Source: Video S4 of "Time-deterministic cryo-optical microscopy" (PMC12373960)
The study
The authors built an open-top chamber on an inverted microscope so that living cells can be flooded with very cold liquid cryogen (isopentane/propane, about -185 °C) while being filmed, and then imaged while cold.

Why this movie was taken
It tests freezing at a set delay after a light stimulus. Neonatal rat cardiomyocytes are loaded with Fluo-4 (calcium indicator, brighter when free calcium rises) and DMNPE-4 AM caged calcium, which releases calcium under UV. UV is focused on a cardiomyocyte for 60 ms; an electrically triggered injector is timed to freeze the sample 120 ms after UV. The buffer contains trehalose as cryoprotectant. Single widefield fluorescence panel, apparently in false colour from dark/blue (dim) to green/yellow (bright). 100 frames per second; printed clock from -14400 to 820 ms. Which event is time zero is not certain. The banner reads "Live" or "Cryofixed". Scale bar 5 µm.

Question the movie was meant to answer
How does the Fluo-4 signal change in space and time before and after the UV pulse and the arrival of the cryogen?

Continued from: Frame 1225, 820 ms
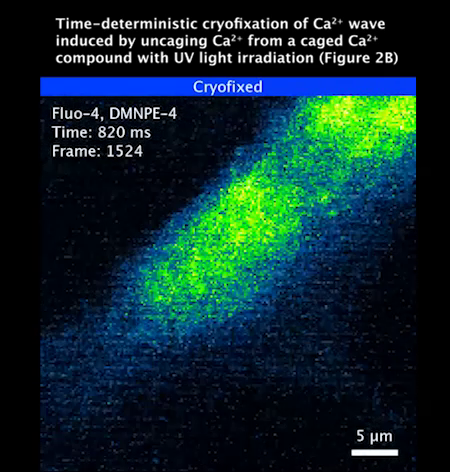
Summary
The cardiomyocyte turns a local calcium load into a spreading rise. UV probably frees caged calcium, ryanodine receptors probably add reticulum calcium, and SERCA and sodium-calcium exchange are expected to remove it. Times are from the printed clock.

At -14400 ms the arm is near rest. The broad end releases calcium on its own, near -13950 ms and again from -13470 ms, before any UV. In an apparent trial pulse, Fluo-4 saturates locally by -13410 ms. The rise then spreads evenly in every direction open to it, at roughly 65 slowing to 40 µm/s, and joins the broad end by about -13110 ms. The arm clears over about 2 s and is near baseline by -11460 ms. Meanwhile the broad end keeps firing, most strongly near -12720 ms, without starting a wave in the arm.

After a text card and an unseen gap, the arm is still at rest apart from brief sparks. A second pulse arrives between -140 and -110 ms, and the rise again spreads. Cryogen takes effect between -20 and 10 ms, and the pattern then keeps its outline to 820 ms, still short of the broad end.

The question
The movie answers this clearly for space and timing, but only partly for calcium level. Before UV the arm is low and the broad end fluctuates (-650 to -140 ms). Fluo-4 then saturates over about 5 to 6 µm (-110 ms), loses that core by -50 ms, probably as UV ends, and spreads to about 15 to 18 µm by -20 ms. At 10 ms the cytosol near rest brightens at both ends, too fast for a wave, while the wave's core hardly changes, so cooling probably changed the dye. The same unequal brightening appears in other freezing recordings from this study. The linking cytosol brightens further until about 130 ms, so arrest may not be instantaneous. From 130 to 820 ms the wave's edges stay within about 0.2 µm. Zero therefore best fits the freeze, although the frames do not mark UV onset.

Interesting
1. The broad end releases calcium repeatedly, some 300 to 720 ms apart, before and after uncaging, without recruiting the arm. It could hold an overloaded store, or respond to activity out of view. A fixed bright point there does not move with the rises, so I am fairly sure they are not contraction, but not of their source. Whole-cell confocal imaging with ryanodine or tetracaine would test this.

2. Relative to rest, the trial rise spreads symmetrically and nearly holds its height some 10 µm toward the opposite end and into the flank, but weakens toward the broad end. Summed Fluo-4 about doubles after UV ends and the front keeps near 40 µm/s beyond 10 µm, which favours regeneration; in another recording of this study, spontaneous waves run steadily at about 63 µm/s. Dye near saturation could mimic part of this, so my confidence is moderate. A lower-affinity ratiometric indicator, with and without blocked ryanodine receptors, would separate them.

3. A small site beside the broad end persists and sometimes flares or widens, as near -13470 and -1070 ms, and spots in the arm recur at the same places. They are probably recurrent spark sites, with dye in an organelle a possible part of the first. My confidence is low to moderate. Fast confocal imaging with an organelle marker and tetracaine could separate them.

